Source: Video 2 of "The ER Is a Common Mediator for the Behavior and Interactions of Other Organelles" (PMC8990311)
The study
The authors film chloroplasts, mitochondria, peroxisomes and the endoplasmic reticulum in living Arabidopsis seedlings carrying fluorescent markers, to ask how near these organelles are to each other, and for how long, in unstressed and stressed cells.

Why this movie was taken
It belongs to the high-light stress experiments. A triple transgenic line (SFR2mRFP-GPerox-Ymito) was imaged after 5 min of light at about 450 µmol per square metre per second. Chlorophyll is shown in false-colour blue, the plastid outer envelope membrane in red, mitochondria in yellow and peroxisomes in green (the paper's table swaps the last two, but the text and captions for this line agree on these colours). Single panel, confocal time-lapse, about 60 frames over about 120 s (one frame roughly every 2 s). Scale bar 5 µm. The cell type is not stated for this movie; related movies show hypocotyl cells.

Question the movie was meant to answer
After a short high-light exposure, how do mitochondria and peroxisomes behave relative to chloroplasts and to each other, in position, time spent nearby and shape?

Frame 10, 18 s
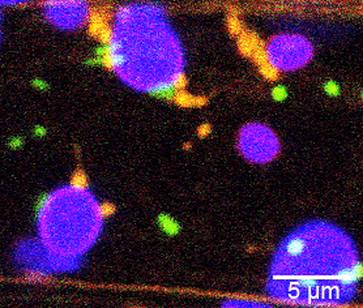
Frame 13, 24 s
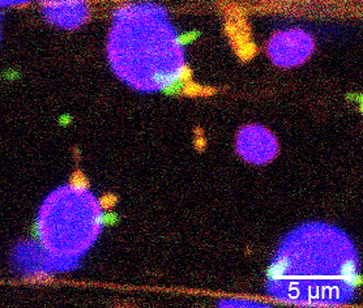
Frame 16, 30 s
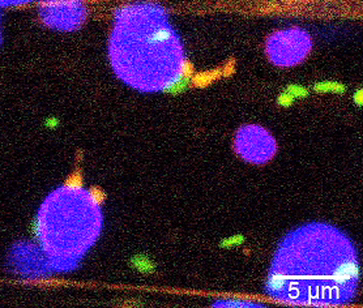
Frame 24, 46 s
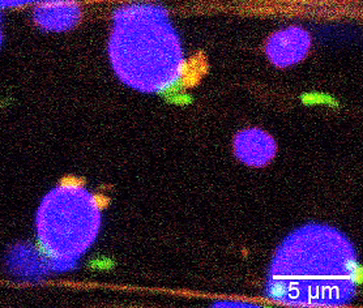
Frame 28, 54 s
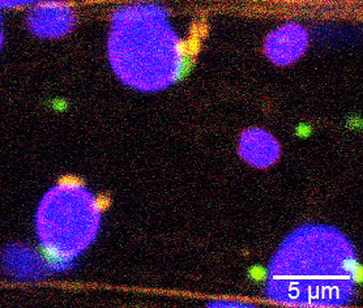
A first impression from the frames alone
A tiny, faint mitochondrial-marker spot stays fixed for about 85 s with no chloroplast touching it, then creeps away. Seen: a dim spot, clearly smaller than any other mitochondrion, appears near this place by about 16 s. It is still there at 26, 44, 60, 72, 86 and 98 s while mitochondria and peroxisomes run past. Between about 102 and 106 s it shifts by roughly 1 µm, and it keeps drifting to 120 s, so it is not a fixed detector flaw. No note mentions it. Inference: it may be a very small mitochondrion or matrix fragment, or an end-on tubule, held by a cytoplasmic strand, reticulum or cortex. If so, long residence needs no chloroplast, and this spot is an internal control for the dwell-time argument. It could also be autofluorescent material or bleed-through from the envelope marker.

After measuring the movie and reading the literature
A tiny mitochondrion-like speck parks, hops, parks again
In one light-stressed Arabidopsis cell, one dim speck the colour of the mitochondrial marker moved in, stayed put for about 85 seconds some 1.6 µm from the nearest visible chloroplast, then hopped about 2 µm and stopped again: a long example of the stop-and-go motion also seen in a second movie.

Untested first: with one optical plane, no unlabelled plant, no separate YFP channel and no ER or actin marker, this movie cannot settle what the speck is, what holds it, or whether a chloroplast touches it from above or below.

The speck is real: one dim dot of mitochondrial colour beside a large chloroplast, present in all 53 frames from 9 to 61. From about 16 to 102 s it stays in place in the cell. Its downward drift, 0.138 px per frame, matches the border's 0.151, and its y displacement relative to the border does not grow; sideways it wanders by 0.1-0.2 µm. A camera flaw would not do this.

Two details change. The speck travels in from lower left just before it parks. Nor does it creep away: it moves 1.9 µm between roughly 102 and 110 s, then parks again.

How ordinary is it? The kind of motion is common, the length is not. In its own cell only this one of 26 interior tracks parked longer than 24 s. In Video_3, 15 of 112 tracks far from chlorophyll parked for at least 30 s, but only 1 for 60 s. Of six isolated bodies checked there by eye, all park, most later leave, and one clearly shifts and re-parks.

What is it? Its width, 0.45 µm, is near the resolution limit. Its green-to-red ratio, 0.52, matches dim mitochondrial pixels and not envelope regions, 0.19, but the cell border has the same ratio. A small mitochondrion is likeliest. A larger mitochondrion lay where the speck first appears until 2 s, so it may be a remnant, but no division is visible.

Does residence need a chloroplast? The in-plane gap of 1.4-1.8 µm fails the authors' proximity rule. Video_3 bodies 9-16 µm from in-frame chlorophyll make the point better. One speck is not a control for dwell-time statistics.

The faint flanking bands are inconclusive, since one persists after the speck leaves.

The passages and figures opened do not report the speck, but Fig 1A shows a peroxisome stationary away from chloroplasts for about 200 s. Small mitochondria trapped in ER corrals are known, as are immobile mitochondria in mesophyll. One study speaks the other way, tying slow wiggling to chloroplasts in mesophyll. What is left is one timed example. A z-stack, 514 nm excitation and an ER marker would settle its identity and anchor.

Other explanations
1. Fragment or tip shed by the larger mitochondrion at this place at 0-2 s and gone by 4 s. For: same place and time. Against: no neck or division seen; the bigger body hides the site. About 12%; overlaps with the best explanation.
2. Autofluorescent or other non-mitochondrial vesicle. For: same G/R as the border; it alone in its cell parks so long. Against: bright bodies of mitochondrial colour also park in Video_3. No unlabelled control. About 15%.
3. Plastid-envelope vesicle or bleed-through. Against: G/R 0.52 against 0.19. About 2%.
4. End-on tubule or tip of an out-of-plane body. Against: compact, hops as one dot. About 5%; needs a z-stack.
5. Detector flaw or noise. Excluded by drift with the cell and the hop.
6. Hidden chloroplast contact out of plane. Not a rival identity; not excluded. In-plane gap 1.4-1.8 µm.
Rivals overlap, so these do not sum to 100%.

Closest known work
Nearest: PMC8990311 (source, opened). A stationary peroxisome away from chloroplasts (Fig 1A), slow cortical movement. Same: residence without a chloroplast. Differs: a peroxisome, unstressed plant. What is left as new: one timed example for a mitochondrion-coloured speck after high light.

PMC4585081 (same lab, opened in passages): plant mitochondria are mostly 0.2-1.5 µm puncta; small ones are trapped in small ER polygons ('corrals'); high light splits tubular ones. Same: small mitochondria and a possible holder. Differs: no timed dwell of one isolated speck in the passages read.

PMC7935954 (opened in passages): in mesophyll, slow 'wiggling' was tied to chloroplast contact and unassociated mitochondria moved above 0.40 µm/s. This goes against a simple reading of free, slow mitochondria; here the cell type differs and sampling is 2 s, not 250 ms. It cites wiggling in other cells when actin is disrupted.

PMC13012880 (opened in passages): immobile mitochondria, peroxisomes and Golgi in leaf mesophyll, suggested to be off actomyosin. Same kind of behaviour; it also finds more linear mitochondrial motion in epidermis.

PMC4713473 (abstract only): mitochondrial vesicles without matrix marker; not a match, since the speck carries the marker colour.

PMC7125145 (abstract only): Miro2 variants attach mitochondria to ER; possible tether, untested here.

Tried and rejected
Detector flaw, repeated frames, noise: rejected.

Envelope bleed-through: rejected by colour.

Colour as proof of a mitochondrion: insufficient, since the cell border has the same G/R.

Strand holding the speck: first profile hinted at it; with control rows it was weak and partly contradictory.

First search for stationary spots: recovered the speck (frames 9-52) but also border pixels and giant mitochondria. Re-run on the interior only, it gave the denominators 1 of 26 and 15 of 112.

'As common as any stop': rejected. The kind of motion is common, but a stay over 60 s is rare: 1 of 26 and 1 of 112.

'Creeps to the end': rejected; it hops and re-parks.

